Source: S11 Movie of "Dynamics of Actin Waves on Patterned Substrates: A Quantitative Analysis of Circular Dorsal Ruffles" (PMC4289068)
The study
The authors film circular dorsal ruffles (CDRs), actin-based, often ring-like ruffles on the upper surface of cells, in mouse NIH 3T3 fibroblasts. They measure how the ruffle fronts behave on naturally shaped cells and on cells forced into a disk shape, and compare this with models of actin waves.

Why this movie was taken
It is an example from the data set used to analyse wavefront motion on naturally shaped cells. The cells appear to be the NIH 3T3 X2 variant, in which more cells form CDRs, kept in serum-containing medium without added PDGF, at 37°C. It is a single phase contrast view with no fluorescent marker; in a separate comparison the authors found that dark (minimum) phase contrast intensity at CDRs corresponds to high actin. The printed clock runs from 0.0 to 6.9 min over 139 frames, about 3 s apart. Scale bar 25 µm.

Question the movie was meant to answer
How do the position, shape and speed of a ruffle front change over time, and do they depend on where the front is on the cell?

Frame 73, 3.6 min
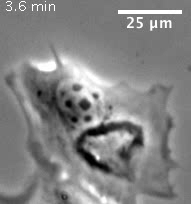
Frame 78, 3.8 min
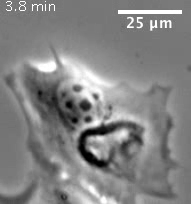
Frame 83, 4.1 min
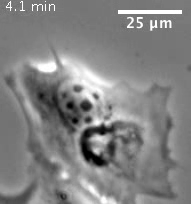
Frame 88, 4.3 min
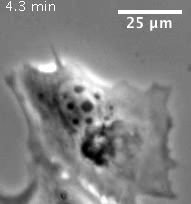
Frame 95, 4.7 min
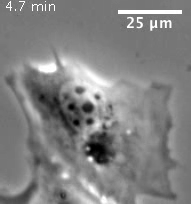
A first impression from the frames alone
A new dense bar rises across the ruffle interior and splits it into a closing half and an abandoned half. Seen: after the rim reopens, a faint streak grows inward from the free end of the surviving arc (about 3.8 min). By 4.1 min it has thickened almost in place into a dense bar that nearly reaches the nuclear-facing arc beside the granules. The side of the bar away from the lamella closes to a solid patch, while the lamella side fades. Established: a broken end in an excitable medium is expected to retract or curl, and the interior behind a front should be refractory. Inference: the interior had regained excitability before the outer rim died, or a membrane fold bridged the two arcs under tension. Either way the ruffle rebuilt a smaller ring instead of simply shrinking, which a plain expand-and-contract wave does not explain.

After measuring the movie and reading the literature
Broken ruffle recloses, probably by its returning wall
In one ruffle on one fibroblast, a dark bar formed across the shrinking ring where and when the returning edge of its broken side was due, though a new wall starting just ahead of that edge cannot be ruled out.

A circular dorsal ruffle is a ring of actin-rich membrane that spreads over a cell and then closes. In this one ruffle, the side facing the lamella loses its dark wall during closure, and a bar then appears across the ring. The first reader saw a new wall dividing the interior.

The evidence against a simple answer comes first. The strong wall does not slide to the bar: it skips about 2 um that never darken fully, and the old flank is still fading where it stood when the bar appears. Part of the bar's foot darkens slightly early. My main test is also limited: a gradual bar started up to about 9 s before the front arrived would be missed, and only a lead of about 24 s is firmly excluded.

The bar is real. A streak leaves the lower arc by frames 73-74, and in frames 78-84 it becomes a dense, nearly stationary band. Drift, background and repeated frames do not explain it. It does not make two halves: the bright area beyond it was 22% of what remained, a corner pocket that faded.

Where did it come from? The time at which each pixel first darkens runs smoothly from the old flank (frame 66) through the bar (78) to the final patch (87), at 0.18-0.25 um/s. At bar height the tissue on the lamella side had already returned to the outside grey level. The likeliest reading, about 60%, is a returning front that goes faint and then re-darkens, helped by a spur from the arc. A fold (20%) and a wall newly made just ahead of the front (15%) remain open. Mechanism is untested: this movie has no actin channel, and the link from dark phase to actin rests on an overlay of other cells.

The exact event was clear in 0 of 5 other movies. Broken rims re-closed or split in 3 of 5 by eye, S9, S4 and S2, with a returning band in S9 and S4 kymographs. S12 shows a rim fold; an S7 open arc shows no bar.

The authors plot this very ruffle in Fig. 4A-C and call it partial decay of an unstable front. Their later two-state model would make a faded rim still a boundary, which is inference here. What is left as new is a single description of how the gap was re-closed.

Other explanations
(1) Membrane fold or spur growing from the lower arc, about 20% as the main cause. For: starts at the arc end; foot leads 1-2 frames in some rows; nearly stationary; 1 clear rim fold in S12. Against: over y 144-150 the bar darkens 2.5-5 frames after the lamella-side pixels, in the order of a sweep.
(2) New actin wall from regained interior excitability, about 15%. For: strong darkening in place beyond an undarkened gap; a start shortly before front arrival is not excluded. Against: no isolated early site, long leads excluded, region beyond already swept. It could not be tested directly without an actin channel.
(3) Old flank or knob carried bodily, about 4%. Against: flank fades in place, gap not darkened.
(4) Image artefact, about 1%. Against: a check and a structured evolution over about 15 frames.

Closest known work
Nearest: PMC4289068 (source; opened, passages plus Figs 1, 3, 4, S2, S4 and S1 Text). Same: this event, plotted and called partial decay of an unstable front with asymmetric closure; division into arcs elsewhere. Left as new: the description of how the gap is re-closed (bar, faint stretch, abandoned pocket), n=1.
PMC5481797 (opened, passages): bistable fronts with distinct interior and exterior actin; contraction as a counter-propagating front. Differs: no re-closure of a partly decayed rim in the passages read.
PMC7614961 (opened, passages): Dictyostelium cups whose lobes close separately; domain splitting scored. Differs: organism, 3D markers.
PMC8355319 (opened, passages): macropinosomes by ruffle collision, several from one ruffle area. Differs: macrophages.
PMC3080874 (opened, passages): curved-activator wave model; nothing matching in those passages.

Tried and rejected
Isolated early-nucleation test: negative, but with limited power. Rigid transport of the flank or knob: rejected. Area trace at threshold 115 leaks at frames 58-62 and 81-82, so 130 and 140 were used. Row 152 left out of the speed range because its fit is unstable (R2 0.20-0.95), row 140 because of one reversal at drop 20. S2 kymograph lines were uninformative. A regular hop distance between dark stations rests on one event and is not claimed.

